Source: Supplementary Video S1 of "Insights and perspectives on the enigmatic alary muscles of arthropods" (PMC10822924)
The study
The authors review alary muscles (AMs), striated multinucleated muscles. In Drosophila larvae there is one pair per abdominal segment (A1 to A7), each muscle attached laterally to the exoskeleton and dorsally to the matrix around the heart (dorsal vessel). Related thoracic muscles (TARMs) link the exoskeleton to the gut. The review covers their development, architecture, innervation, mechanics and evolution.

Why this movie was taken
It shows the AMs live in a third-instar Drosophila larva while it crawls. AMs are labelled by AME_R-Gal4 driving UAS-cd4-tdGFP; nuclei of heart cells (cardiac, pericardial and valve) are labelled by HandC-GFP. Both reporters are GFP, so they appear together in one greyscale channel and must be told apart by shape and position. Single panel, 179 frames, 700 by 542 pixels. No treatment is mentioned. Frame interval, scale and larval orientation are not given in the caption or printed in the first and last frames.

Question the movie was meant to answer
What do the AMs, and the heart cells they are connected to, look like and do as the larva moves?

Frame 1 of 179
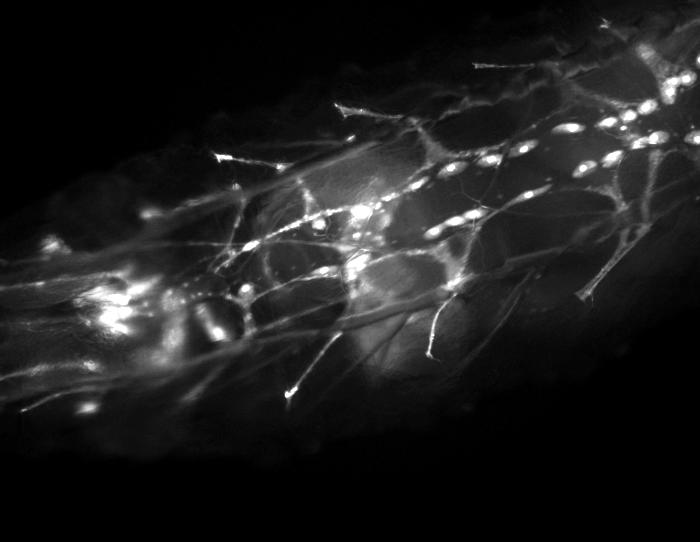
This is an intact third-instar larva whose alary muscles (AMs) suspend the heart inside a body that is about to deform. Each AM is a thin, striated, multinucleated muscle running from the exoskeleton to the matrix around the dorsal vessel. In other work, AMs behave as very extensible, spring-like tethers that help keep the heart and tracheae in place, so crawling tests how they and the heart accommodate segments that shorten and lengthen.

The membrane reporter outlines AMs as slender arms that flare at their lateral attachments and branch into sheets and strands beside the heart, repeating segment by segment. HandC-GFP marks the heart-associated cells: two rows of oval bodies with bright nuclei, probably mostly pericardial cells, flank the vessel. These are largest toward one end, probably posterior; the bright mass at the narrower end may include anterior Hand-positive tissue such as the lymph gland, but it is too blurred to identify.

AM attachments are fairly evenly spaced through mid-body, but the frontmost gap on each side is about a third shorter than the next, so the front segment is probably contracted or simply tapers. Most outer arms lean forward from heart to wall: the body wall sits ahead of the heart. Several AMs bend midway, near faint lengthwise bands that may be tracheal trunks, which suggests deflection around them or slack. One frame cannot reveal the crawling phase or whether an AM is contracting.

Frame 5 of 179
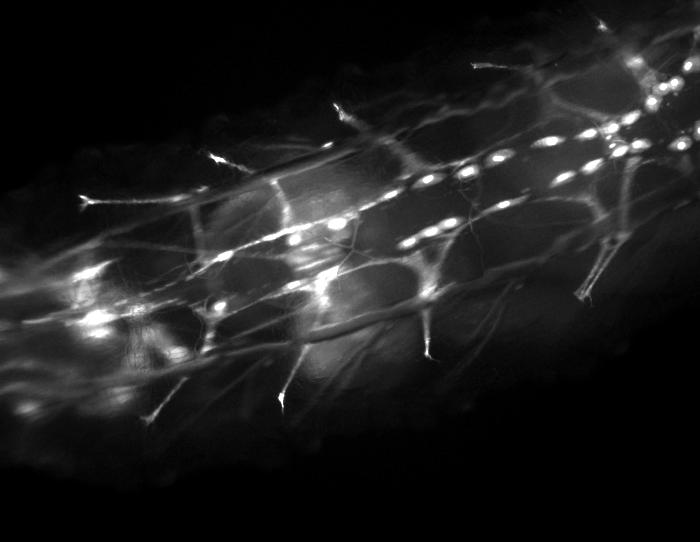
The heart is sliding toward the presumed anterior end while the mid-body wall stays almost still, so the alary muscles are working as pivoting tethers. Front and mid-body heart-associated cells shift forward together, slowly at first and then faster, keeping their spacing, but the rearmost pericardial cells move less than half as far, so the back of the cardiac line is already being drawn out. In the middle segments the lateral attachments hardly move, yet the inner arms follow the heart, and one AM swings from oblique to nearly perpendicular.

Farther forward, the attachments themselves advance and the short front segment re-lengthens by about half. There one AM is drawn into a straight, visibly longer arm, although part of that gain may be its tilting into the focal plane.

Internal organs also move ahead of the body wall in other studies of crawling larvae. The push here probably comes from body-wall muscles and internal fluid pressure, with AMs yielding passively, but active AM contraction cannot be excluded.

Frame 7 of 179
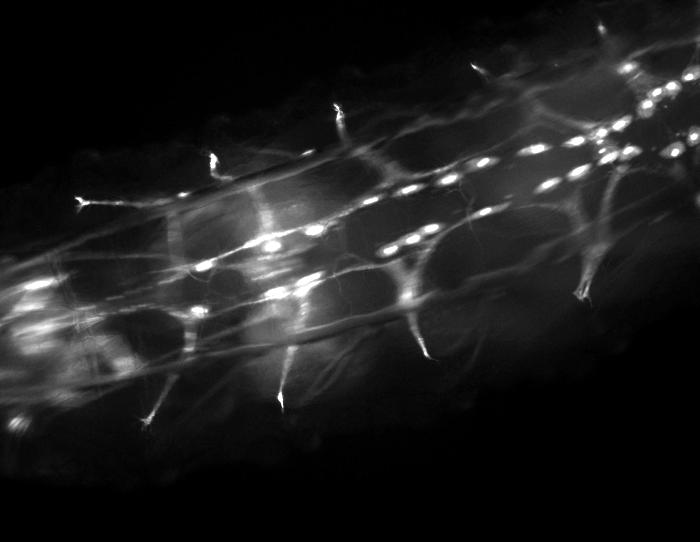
The heart keeps sliding forward although the lateral attachments of the alary muscles (AMs) have almost stopped, including those at the front that were advancing before. The internal organs are thus now moving relative to a nearly stationary body wall. The movement is graded: the blurred anterior tissue travels furthest, front and mid-body heart-associated cells less and posterior ones least, so the gaps between groups stretch while the spacing within a cluster holds.

As their inner ends pass their anchors, several outer AM arms on one side swing upright and look shorter; one bends into a hook just outside the presumed trachea. A bent arm suggests slack rather than active pulling, though tilt out of focus could exaggerate the shortening. On the opposite side, a mid-body AM goes from upright to trailing behind the heart. The AMs probably pivot and yield while tissue ahead, or fluid pressure, draws the heart forward. The broad, barred look of the fast-moving inner arms is probably beads smeared by motion, so it says nothing about sarcomeres or contraction.

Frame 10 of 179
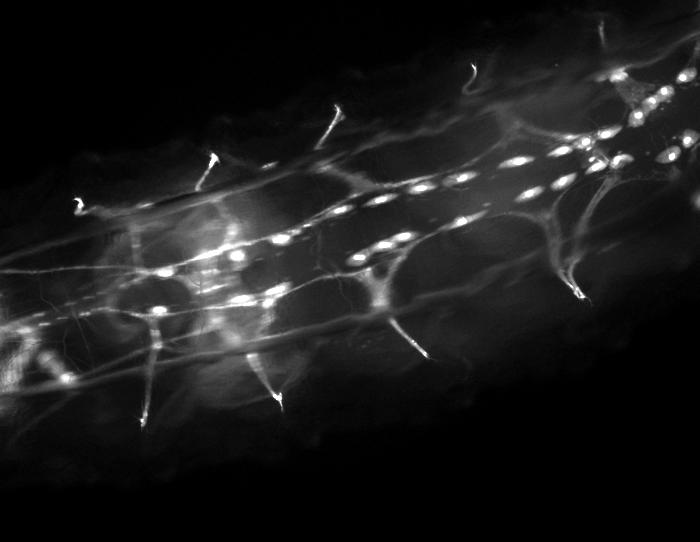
The heart keeps moving toward the presumed anterior end at a fairly steady pace, while the lateral attachments of the alary muscles (AMs) stay essentially fixed. The forward front is still the fastest: heart-associated cells there shift several times farther than the posterior-most pericardial cells, so the cardiac line as a whole is still being drawn out.

Each AM's state follows where its inner end lies relative to its anchor. On one side, the frontmost visible outer arm goes from long and straight to wavy and hooked as its inner end approaches the anchor. Its neighbour, hooked earlier, has straightened and now slants the other way, and a more posterior arm newly curls. Opposite, the front arm swings upright while the next two tilt to trail the heart.

This slackening and re-extension fits passive tethers. Buckling argues against strong tension in those outer arms at that moment, though weak contraction elsewhere remains possible. After passing its anchor, a retensioned AM could begin to restrain the heart, but no braking is visible yet.

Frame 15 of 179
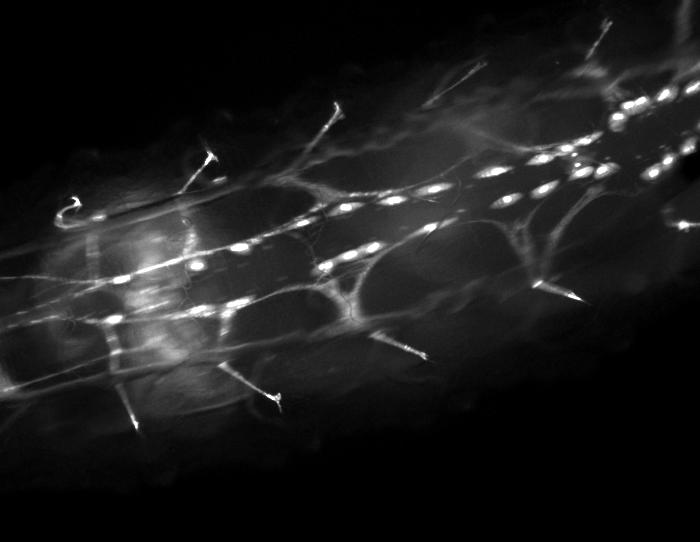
The piston-like slide of the heart continues, speeding up near the end of this interval, and the rear now joins it. The last pericardial clusters advance slightly more than those just ahead, so stretching is no longer graded along the whole heart. A lateral attachment behind them also moves forward, while mid-body anchors stay put. In other larval studies, the tail and gut move forward before the body-wall wave crosses mid-body; this could be that phase, with the rear pushing the viscera.

More alary muscles have passed from slack to extended. The hooked posterior arm straightens into a long backward slant, and mid-body outer arms on both sides lengthen as the heart moves beyond their anchors, though tilting may add to this. Only the frontmost arm on one side still lags, its hook deepening into a hairpin. The opposite frontmost arm now trails. Passive recoil could resist further travel, but the accelerating heart shows no net braking.

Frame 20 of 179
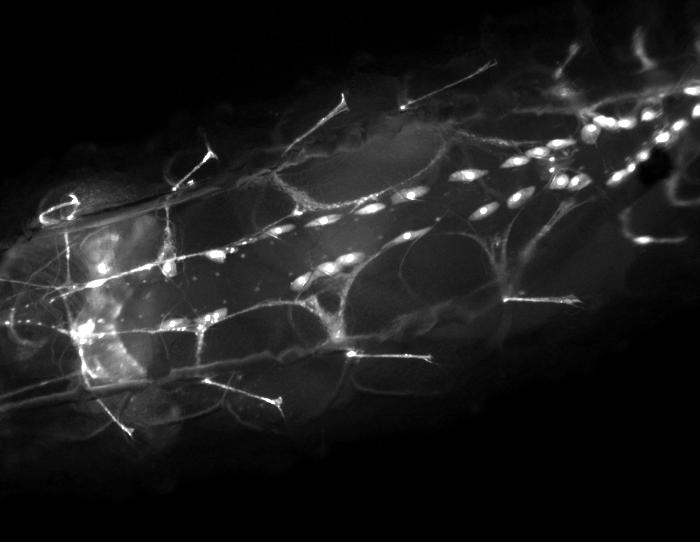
The heart's forward slide is slowing in mid-body just as a body-wall contraction appears to arrive from the rear. Most front and middle heart-associated cells advance by similar amounts, then barely move by the end, so the earlier front-to-back stretching has nearly stopped. The rear still advances: a lateral attachment there moves forward about as far as the nearby pericardial cells, while the next one ahead stays put or slips back slightly, shortening that segment by about a third. This supports the idea of a piston-like visceral movement preceding the peristaltic wave.

The alary muscles show the difference. Where anchors are fixed, outer arms become straight and distinctly longer, some by nearly half, although tilt may contribute; where wall and heart advance together, the rear arm barely changes length. The frontmost hairpin folds into a loop, so it remains slack. Recoil from the extended arms could now be braking the heart, but the push may simply be ending.

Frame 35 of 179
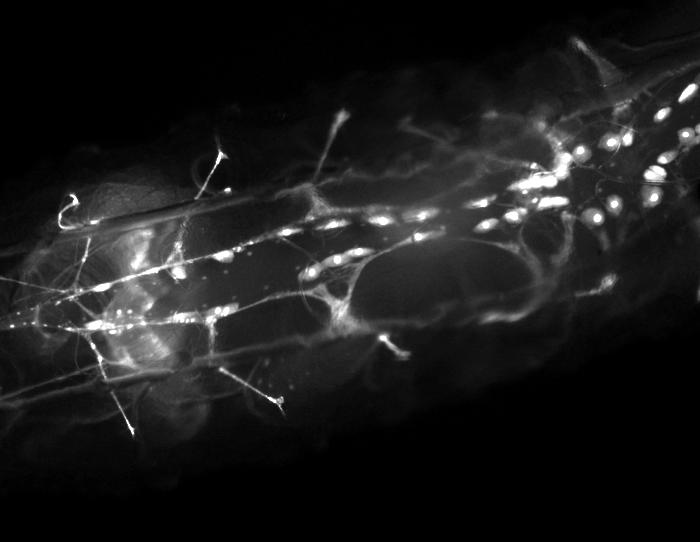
The body-wall contraction now sweeps forward from the rear into mid-body, letting the wall catch up with the heart that had slid ahead of it. Rear lateral attachments on both sides move strongly forward, fastest in the second half of the interval; a mid-body attachment follows late, while the frontmost barely shift.

As the wall advances, the stretched alary muscles (AMs) unload. A rear outer arm shortens, points outward, then slants forward as its anchor overtakes its inner end. The mid-body arm ahead shrinks by more than half, though tilt probably exaggerates this. Their inner junctions also slip backward, which fits elastic recoil but could also reflect active shortening.

The heart mostly holds its position, with a slight rearward drift at front and mid-body. Rear pericardial cells briefly slip back, then move forward with the wave, bunching against those ahead; some change from spindle-shaped to rounded, probably as longitudinal stretch eases. The frontmost looped AM opens into a hook, still slack.

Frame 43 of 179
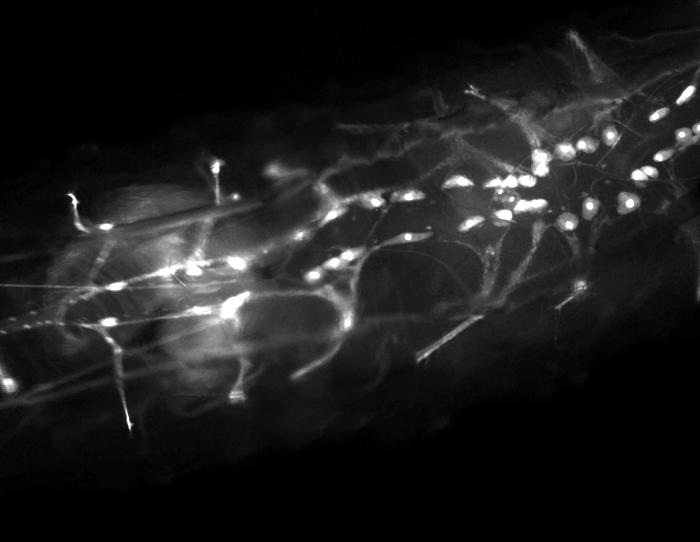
The peristaltic wave now reaches the front-middle segments, and the wall there overtakes the heart. Mid-body attachments advance from the start of the interval; those one segment farther forward hold still, then jump forward late, while the frontmost barely move.

Each alary muscle (AM) reverses its lean in turn. On one side, a mid-body arm swings from trailing through upright to leading, and like its rear neighbour it then lengthens visibly, though tilt may contribute. The next arm forward shortens and turns upright as its anchor arrives. AMs are thus unloaded, then probably re-extended the other way, as expected of two-way tethers.

The heart is being gathered lengthwise: rear pericardial cells move forward, mid-body ones stay nearly level, and front cells slip backward late. That backward slip helps uncoil the frontmost hooked AM. Recoil, AM pull or returning viscera could drive it; deeper tissue streaks while nearby heart cells stay sharp, so it probably moves independently, perhaps as gut.

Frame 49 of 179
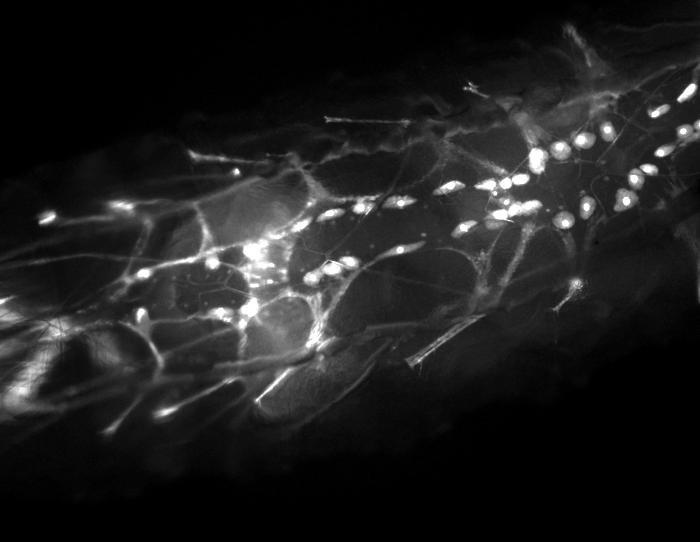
The peristaltic wave sweeps through the front segments while the heart there recoils, so wall and heart now slide past each other in opposite directions. Front-middle attachments on both sides move forward strongly from the start, the frontmost follow later, and the rear half is almost still.

The anterior alary muscles (AMs) are re-extended by this opposed motion. Outer arms that stood upright now lean ahead of the heart, about doubling in apparent length in one segment. The frontmost AM, long hooked, straightens, ending its slack phase; tilt and focus may exaggerate the gain. Stretched this way, AMs could limit the heart's rearward travel, though active contraction is not shown.

Front heart-associated cells slip backward while mid-body ones shift slightly forward, roughly halving some gaps between them. Short lengthwise streaks and small spots, possibly cardiac folds and nuclei, appear between the rows, partly through refocusing. Blurred tissue also moves rearward from ahead, suggesting that viscera are returning with the heart.

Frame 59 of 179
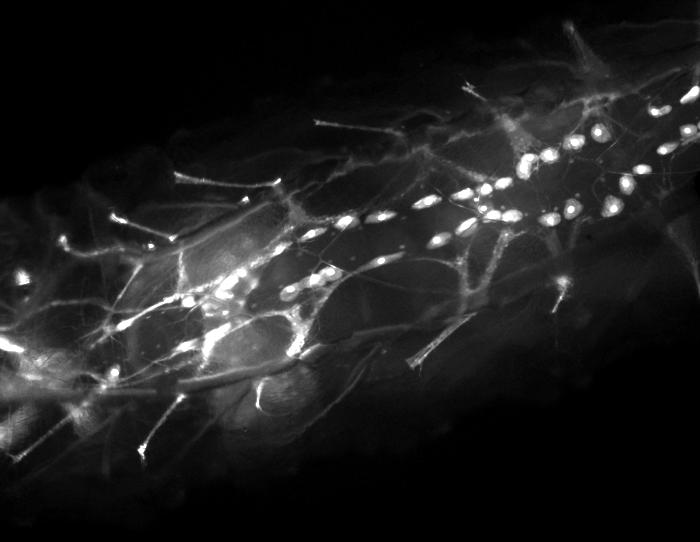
The peristaltic wave finishes its passage through the front, and the heart reverses from recoil to a forward return. Most front attachments advance only early on, and those on one side then fall back, but the frontmost attachment on the other side keeps travelling forward until near the end, drawing its arm into a long straight forward lean. The whole front end meanwhile shifts toward that second side, probably a head turn or body roll. Rear and most mid-body anchors stay put.

The heart gains speed slightly in the later half. Mid-body heart-associated cells advance farther than those near the tail, reopening gaps. Front segments re-lengthening behind the wave and recoil of extended alary muscles (AMs) could draw the heart forward; whether a new visceral slide is beginning is unclear.

The AMs respond unequally on the two sides. On the side the front moves toward, one straight outer arm collapses into a hook as its inner end passes its nearly fixed anchor, and the next swings more upright. Opposite, two arms keep their length as wall and heart shift together, while the frontmost turns wavy when its anchor retreats. Slack therefore returns wherever the two ends approach each other, again favouring passive tethers.

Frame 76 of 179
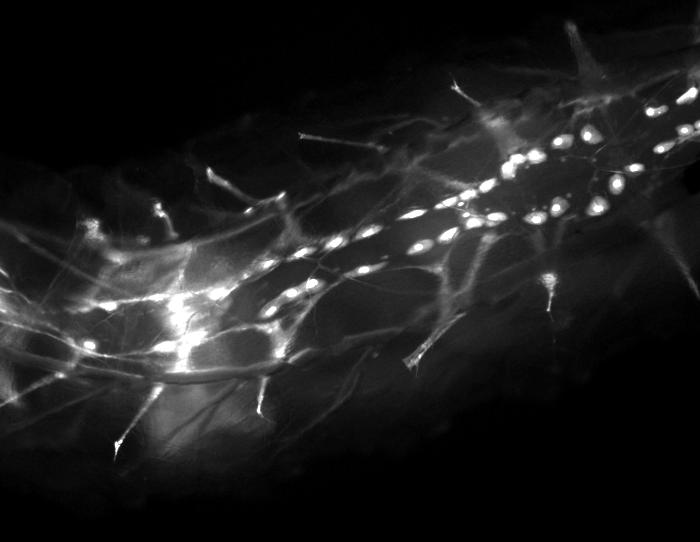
The larva bends its front end sideways, away from the flank it had just shifted toward, shortening one flank and lengthening the other. This supports a head turn over a pure body roll. On the inner flank, front lateral attachments slip rearward while the mid-body one behind them advances slightly, closing that gap by about a third; on the outer flank the corresponding gap widens, and the tracheal trunks curve. Larvae turn by contracting front segments unequally on the two sides (PMC3156121), probably the cause here.

The alary muscles (AMs) become asymmetric accordingly. Inner-flank arms crumple or kink, one losing about half its apparent length, while on the outer flank a long arm stays straight and slightly extends, and the earlier hook uncoils. Slack on one side and extension on the other again favour passive tethers, although tilt and defocus affect the front arms.

The heart eases forward, pauses, and then steps forward again late, most at the front and mid-body, past lateral attachments that are by then almost still. That late step could belong to the turn or begin a new visceral slide.

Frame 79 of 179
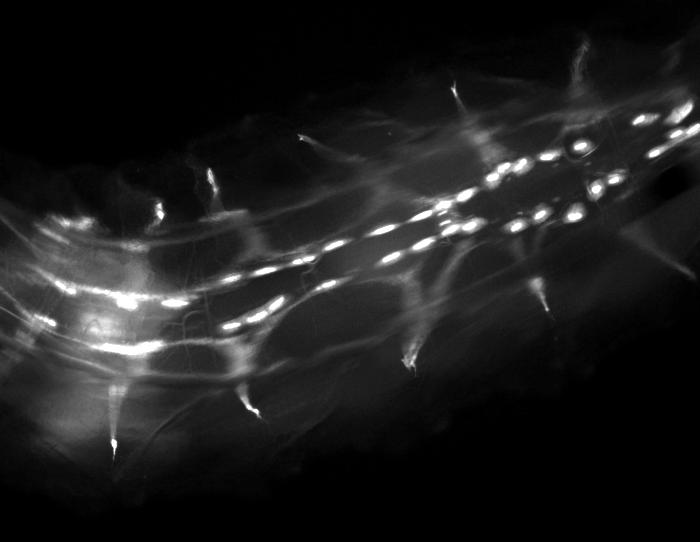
The heart now makes a clear second forward slide past an almost stationary body wall, each step larger than the last. Attachments on both flanks hold still, so turning is a poor explanation, and the late step of the last interval was probably the start of this visceral piston. As in the first stroke, motion is graded: front heart-associated cells advance about twice as far as most rear ones, drawing the cardiac line out. A blurred patch between the front rows travels farther still, consistent with deeper viscera leading and the heart being dragged, though its identity is unclear.

The alary muscles (AMs) pivot together. The long oblique outer-flank arm swings upright and appears shorter, while the next bends as its inner end passes its anchor. On the inner flank, a kinked arm folds upright and its rearward neighbour shortens. Defocus exaggerates some shortening, but slackening wherever the ends approach again fits passive tethers. Several pericardial cells look more spindle-shaped, probably through stretch plus motion blur.

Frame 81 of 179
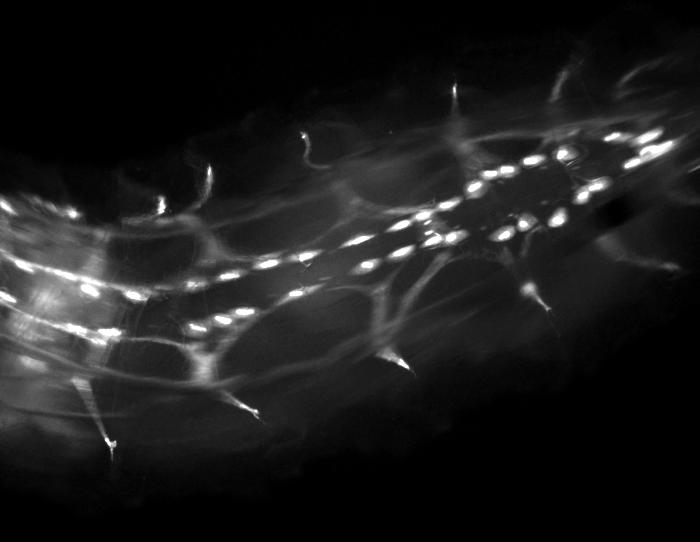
The second forward slide is now whole-heart. As in the first stroke, the rear has begun to push in while the middle lags. Front heart-associated cells advance about twice as far as those in the rear middle, widening a front gap, but the last pericardial clusters also outrun their neighbours and close up on them. Rearmost lateral attachments move forward while mid-body and front ones stay fixed. This fits a tail contraction driving the viscera before the wall wave arrives, and the blurred patch between the front rows still slightly outpaces the heart.

The alary muscles (AMs) switch again. On the outer flank, the frontmost visible arm, broadened and barred by its fast swing, passes from upright to trailing and lengthens slightly, and its bent neighbour straightens. On the inner flank, a mid-body arm curls into a hook as its inner end nears its anchor. Repeating this cycle supports passive tethering.

A fused front streak resolves into separate nuclei, so some of the stretch I inferred in the last note was probably blur.

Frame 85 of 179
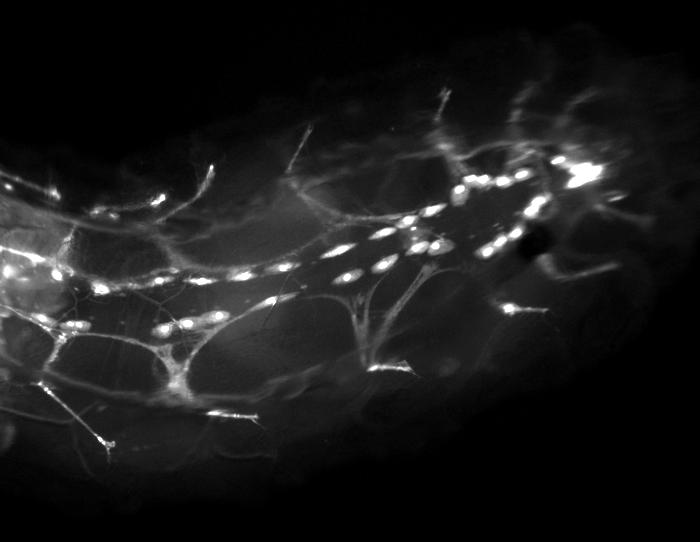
The second stroke is passing from visceral piston to body-wall wave: the front heart slows almost to a stop while the tail keeps pressing in. The rearmost lateral attachments on both flanks move forward with the last pericardial clusters, while mid-body anchors stay nearly fixed. Those clusters advance about four times as far as mid-body heart cells, so the rear of the cardiac line shortens by roughly a third and its cells crowd together.

The alary muscles (AMs) follow the first-stroke sequence. The inner-flank hook opens into a straight arm trailing behind the heart, and its forward neighbour lengthens. On the outer flank, arms with fixed anchors swing toward the body's long axis, some lengthening by a third to a half, although tilt and sharper focus may contribute. The rearmost outer-flank arm, whose anchor travels with it, bends instead, suggesting it is slack.

Recoil of the extended AMs may help slow the front heart, but a fading push would look similar.

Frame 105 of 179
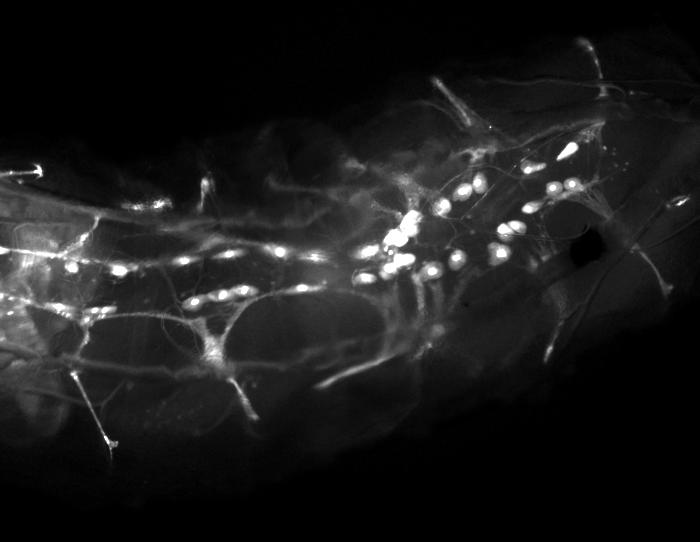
A forward peristaltic wave now follows the visceral slide, climbing from the tail into mid-body while the wall ahead of it stays put. Rear attachments of the alary muscles (AMs) step forward first, then hold still with their arms spread outward as the tail re-lengthens. On the clearer flank a mid-body attachment begins to move only from about frame 97 and then advances by well over half a segment, while its forward neighbour has scarcely started. The gap between them shrinks by more than half, so that segment is now contracting.

The heart is squeezed lengthwise. Front and mid-body heart-associated cells creep forward until about frame 90, then slip back, with the tracheae slipping two to three times as far, as if the visceral push had been released. Some rear cells are drawn back as the tail re-lengthens, then are carried forward by the wave. The two streams meet around the probable valve, where cells crowd, while those behind it separate and look rounded.

The AMs follow their ends. The mid-body outer arm goes from trailing through upright to a long forward lean as its anchor overtakes its inner end, finishing over half longer than it began; the next arm forward is only tipping upright. The rear arm that had bent uncoils. Passive two-way tethering explains this, although tilt and defocus affect lengths.

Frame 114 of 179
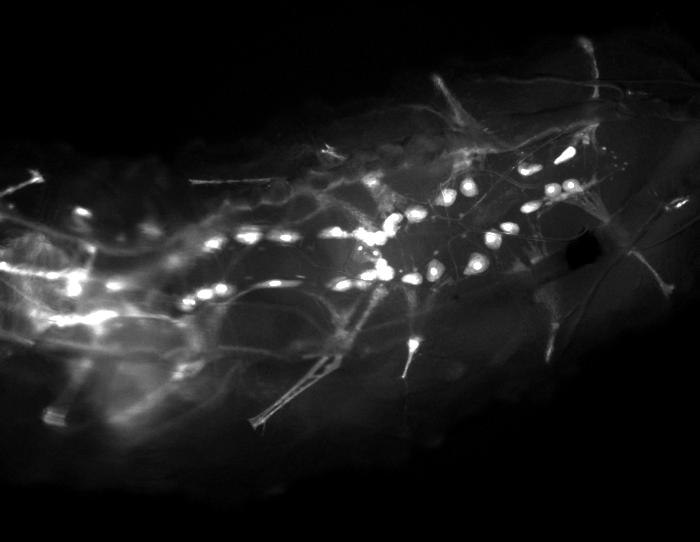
The forward wave sweeps on from mid-body toward the front, and the wall overtakes the heart segment by segment. On the clearer flank, the mid-body attachment that was already moving slows to a stop, the next ahead travels forward throughout, and the one ahead of that holds until about frame 110 and then jumps. The gap behind the moving front roughly doubles while the one ahead shrinks by about two thirds, so segments re-lengthen behind the wave as others shorten before it. The first attachment comes to rest almost exactly where its forward neighbour had stood: one wave carries the wall about one segment.

The alary muscles (AMs) reverse in turn. The first arm stays in its long forward lean and opens from a single line into two parallel strands, and its inner branch draws out straight and sharp. The arm ahead swings from trailing through upright to a long forward lean. The next turns upright and starts to lean forward, although defocus affects both.

The heart lags the wall, then follows. Front cells slip slightly back, while mid-body cells stay level at first and move forward late, so cells crowd toward the front. The extended AMs probably help pull the heart forward, but returning viscera or fluid pressure could contribute.

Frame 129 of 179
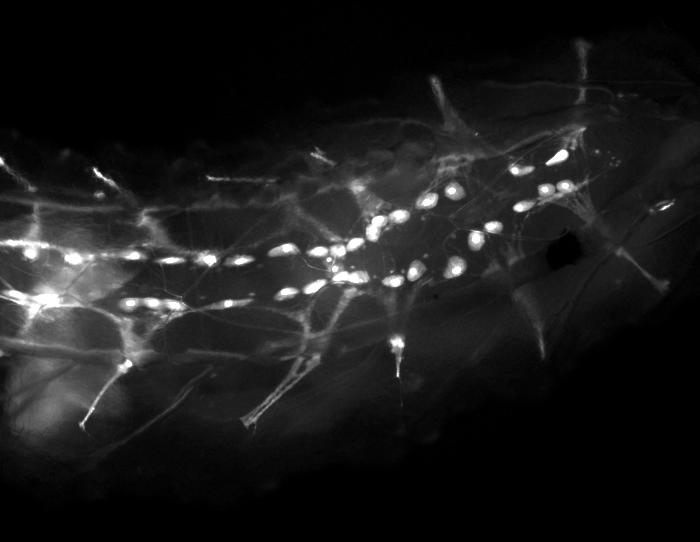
The forward wave leaves through the front segments, and the heart catches up with the wall. The last visible attachments of the alary muscles (AMs) at the front finish their forward step by about frame 120 and then stop, while those farther back are already still.

The heart keeps moving after the wall has stopped, and its parts move in sequence. Mid-body heart-associated cells advance from the start, while front cells hardly move until about frame 121 and then travel nearly twice as far as mid-body ones. The last cluster barely moves more than the wall. The cells crowded around the probable valve and at the front therefore separate, relieving the compression that accompanied the wave.

The AMs unload again. The front outer arm, drawn straight into a forward lean by the passing wave, then swings toward upright, shortens by about a sixth and finally bows slightly, while the long mid-body arm shortens modestly and a rear arm turns upright. Recoil of these extended AMs could have started the heart forward, but segment re-lengthening, viscera or fluid pressure probably contribute, since the slide continues and quickens at the front as the arms slacken. That late quickening past a still wall could be the start of a new visceral slide.

